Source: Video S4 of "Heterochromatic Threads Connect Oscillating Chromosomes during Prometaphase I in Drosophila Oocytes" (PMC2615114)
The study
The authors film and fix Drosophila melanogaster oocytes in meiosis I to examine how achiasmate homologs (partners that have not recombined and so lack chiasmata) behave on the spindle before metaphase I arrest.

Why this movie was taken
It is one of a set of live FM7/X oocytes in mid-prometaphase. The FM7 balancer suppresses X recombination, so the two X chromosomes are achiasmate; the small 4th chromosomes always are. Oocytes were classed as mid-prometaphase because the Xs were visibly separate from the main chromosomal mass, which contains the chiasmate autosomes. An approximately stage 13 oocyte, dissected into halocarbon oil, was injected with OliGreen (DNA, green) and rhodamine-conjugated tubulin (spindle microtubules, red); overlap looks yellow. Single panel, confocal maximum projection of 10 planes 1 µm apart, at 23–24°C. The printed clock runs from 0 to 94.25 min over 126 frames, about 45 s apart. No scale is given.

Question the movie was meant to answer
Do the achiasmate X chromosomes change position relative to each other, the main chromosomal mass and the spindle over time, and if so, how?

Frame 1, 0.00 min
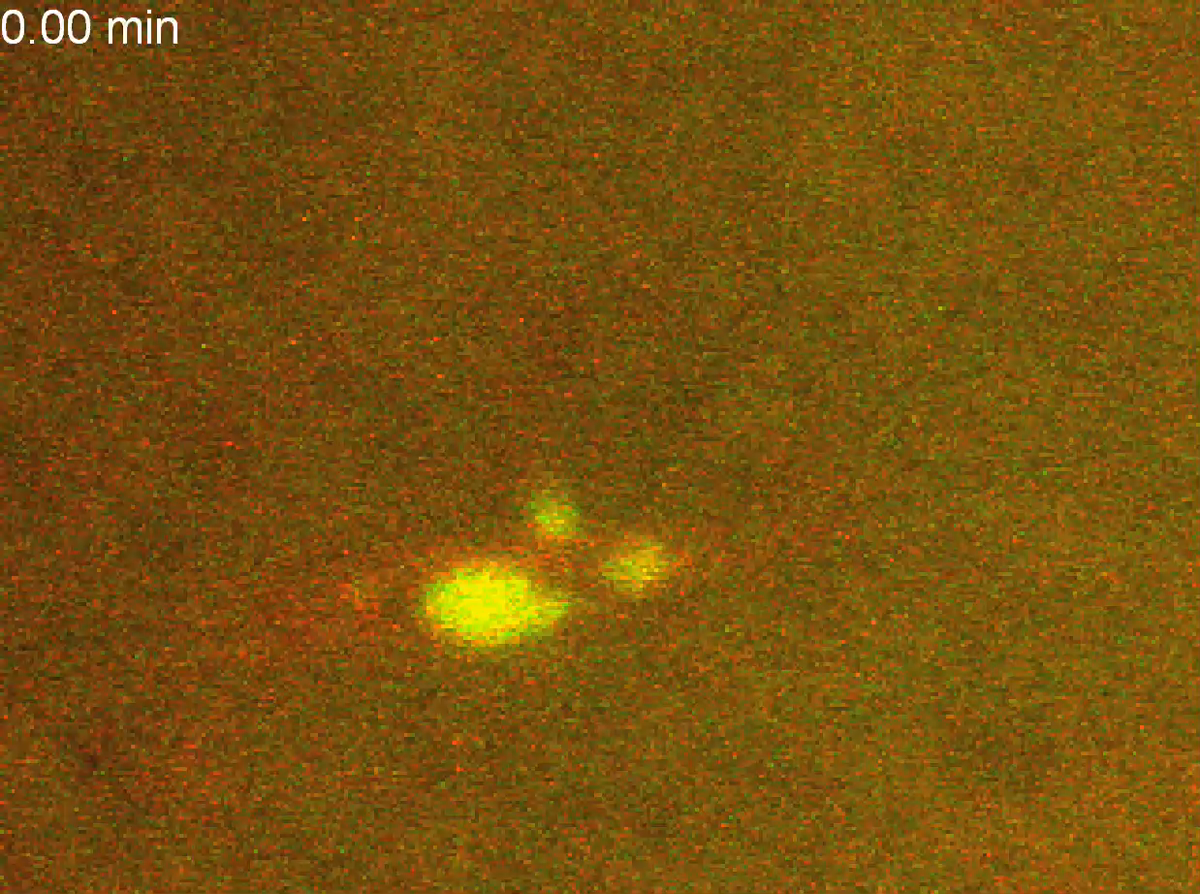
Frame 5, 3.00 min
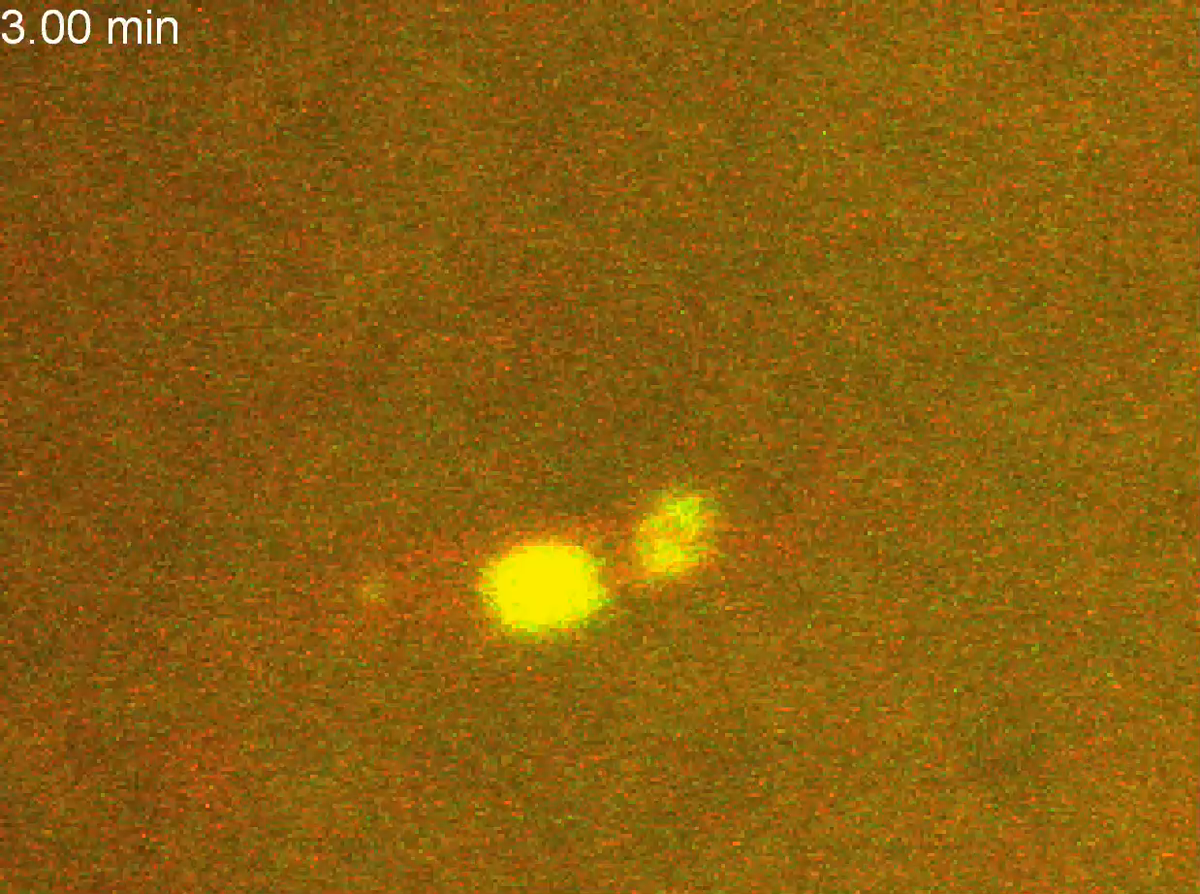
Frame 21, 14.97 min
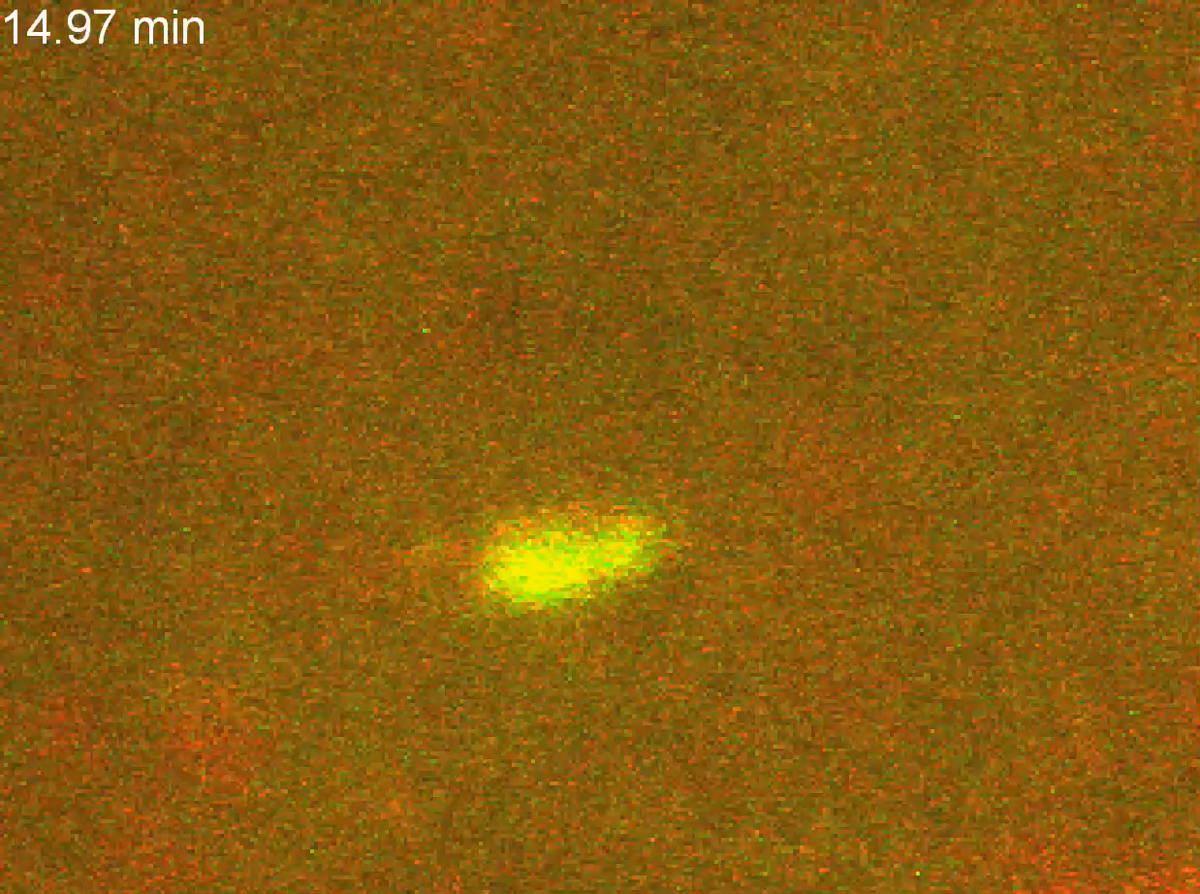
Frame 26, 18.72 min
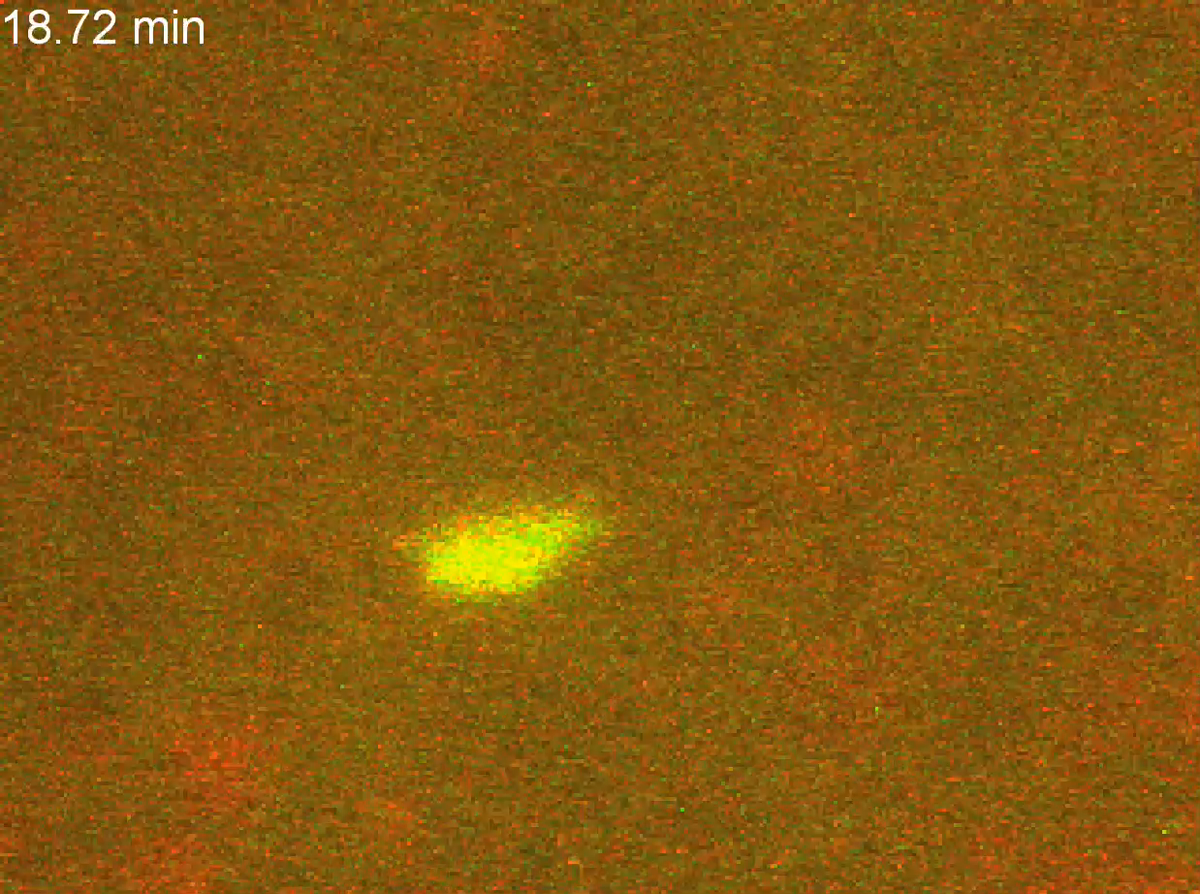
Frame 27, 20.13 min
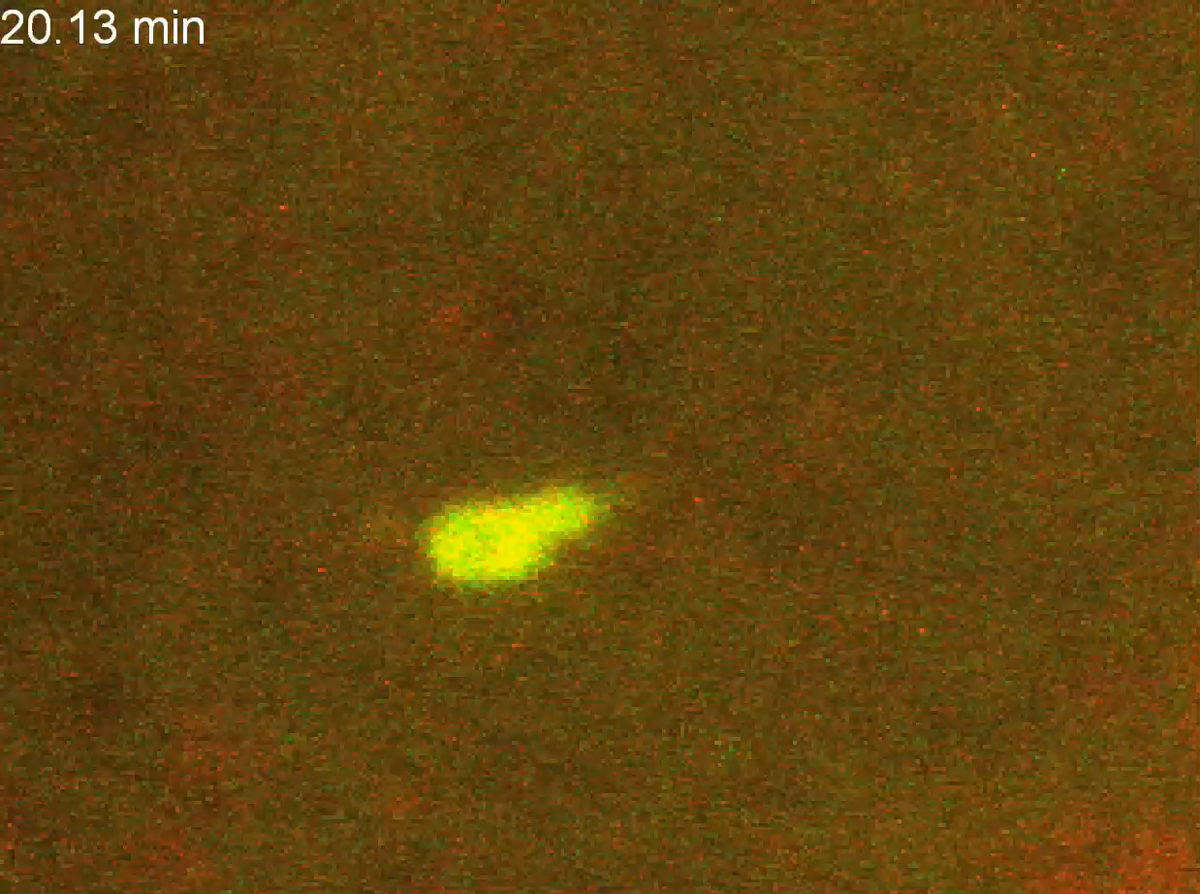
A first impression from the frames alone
The mass appears to slide toward the putative 4th, so part of the jump may be movement within the spindle. Seen: between frames 11 and 15 the mass and X pair shift away from the X side by roughly half the mass length. The opposite DNA speck shifts the same way by clearly less, so the gap closes mostly because the mass advances. A nearby tubulin-rich patch hardly moves. The speck is lost by frame 18. Inference: if the whole spindle had slid rigidly, the speck should have kept its distance. Either the chromosomes slid along the spindle, or the spindle slid one way while the 4th moved inward relative to it. This qualifies the notes' reading of a whole-spindle slide and of the 4th simply approaching. The speck's identity is not proven.

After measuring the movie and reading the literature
Chromosome slide not shown by in-between frames
Two frames of one fly egg film suggest that the main chromosome clump slid toward a tiny chromosome, but the frames between show the tiny one moving in first and then both shifting together, and the spindle ends were too faint to tell what slid on what.

The decisive test, movement of the chromosomes relative to the spindle poles, could not be made in this movie: the tubulin tip was unreadable and matching the tubulin arm failed. What follows concerns one event in one oocyte, in a 2D projection.

The first reader's endpoints are right. From frame 11 to 15 the mass moved -63 px in x, the speck -27 px, and their separation fell from 155 to 120 px (a check agrees). But the frames between do not show the mass advancing on the speck. In 11-13 the speck moved 42 px toward a nearly still mass, and separation fell from 155 to 122 px. In 13-15 both moved -70 px, ending at 120 px. Three cytoplasmic patches moved only -6 to -21 px then, so stage drift alone does not explain it.

Several measurements go against a simple rigid slide. Inside the jump, separation rose to 133 px and fell again; in step 14-15 the mass gained 13 px. In 15-16 the speck moved +44 and the mass +21. Of 8 large mass steps, the speck went the same way in 5 and the opposite way in 3. Without 13-15, speck and mass steps correlate at only 0.14.

Jitter also limits both readings. Separation read 147, 116, 160 px in frames 8-10, and two-frame changes range from -35 to +38 px, so even the 11-13 approach is not clearly beyond it. Methods describe ten planes with 20 s between acquisitions, a set about every 40 s; I infer that movement during the stack displaces and smears bodies at different depths. What exceeds jitter is slow closure, 171 px at frame 4 to 97 at frame 17, about 2 µm.

Of three other movies opened, only S2 was measurable: the spindle midpoint followed the mass in 15 of 16 large steps. That makes whole-spindle movement plausible here, not shown. The reader's second alternative, spindle sliding while the 4th moves inward, therefore partly stands; a mass slide is neither supported nor excluded.

Figure 3 shows this oocyte, marks the speck as 4th chromosome(s), and has it absent at 13.5 and back at 15.0 min, as in the pixels. The text passages read report X return but no 4th-mass distance. Return before metaphase arrest is established. A later paper from the same method calls wild-type spindles fairly stationary, so the jumps may reflect this preparation, which is untested. The apparent slide is best treated as sparse sampling plus stack jitter.

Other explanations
1. Stack timing and projection account for most of the 11-15 change. For: ten planes with 20 s between acquisitions and a set about every 40 s (Methods), so a stack takes roughly 20-25 s (inference); smeared specks; 147-116-160 px jitter and two-frame changes of -35 to +38. Against: trend over frames 4-17. About 25%.
2. Mass and Xs slide within the spindle toward the 4th. For: endpoints; mass gains 13 px in 14-15; in 11-13 an unseen rightward spindle move with the mass sliding back would look the same. Against: 13-15 leaves the separation at 122 to 120 px. Not measurable without poles. About 10%.
3. Speck is cytoplasmic. Against: follows DNA more than patches in 13-15; marked as 4th in Figure 3. For: opposite motion in 3 of 8 large steps; no FISH here. About 4%.
4. Stage drift alone. Against: patches -6 to -21 px, DNA -70. For: patches do follow mass steps in part (slopes 0.22-0.29). About 1%.

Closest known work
Nearest: PMC2615114 (source, passages opened): same oocyte, X return, 4th marked, spindle movement noted in another oocyte. Left over: the stepwise track of one event, which is not a new phenomenon. PMC3154956 (passages opened): same method; wild-type spindles typically remain fairly stationary, gamma-tubulin mutant spindles shift and rotate; no mass slide toward the 4th found. PMC7202005 (passages opened): nonexchange chromosomes congress before metaphase arrest, citing Gilliland et al. 2009 (not opened); fixed oocytes. PMC10807755 (passages opened): spindle actin and chromosome alignment; no slide found. Searches in checks: no closer title or abstract.

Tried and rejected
Background registration: correlations 0.15-0.34, perhaps pinned by fixed shading; patches tracked instead. Red kymograph and tip finder: no reliable spindle end; red near DNA may include bleed-through. Tubulin-arm matching: 11-13 gave +90 and 13-15 gave +49 px, with rival peaks of 0.49 and 0.60 and several shifts at the search limit, so uninformative; no positive control. Gaussian fit failed at frame 16; windowed centroids used. A check crashed, rerun as 28. Speck-mass x-step correlation 0.56 (permutation p 0.015) but 0.14 without 13-15, and 5 of 8 large steps agree in sign: not proof of rigidity. Patch steps partly follow mass steps (r 0.33-0.77), so some drift or flow is shared.

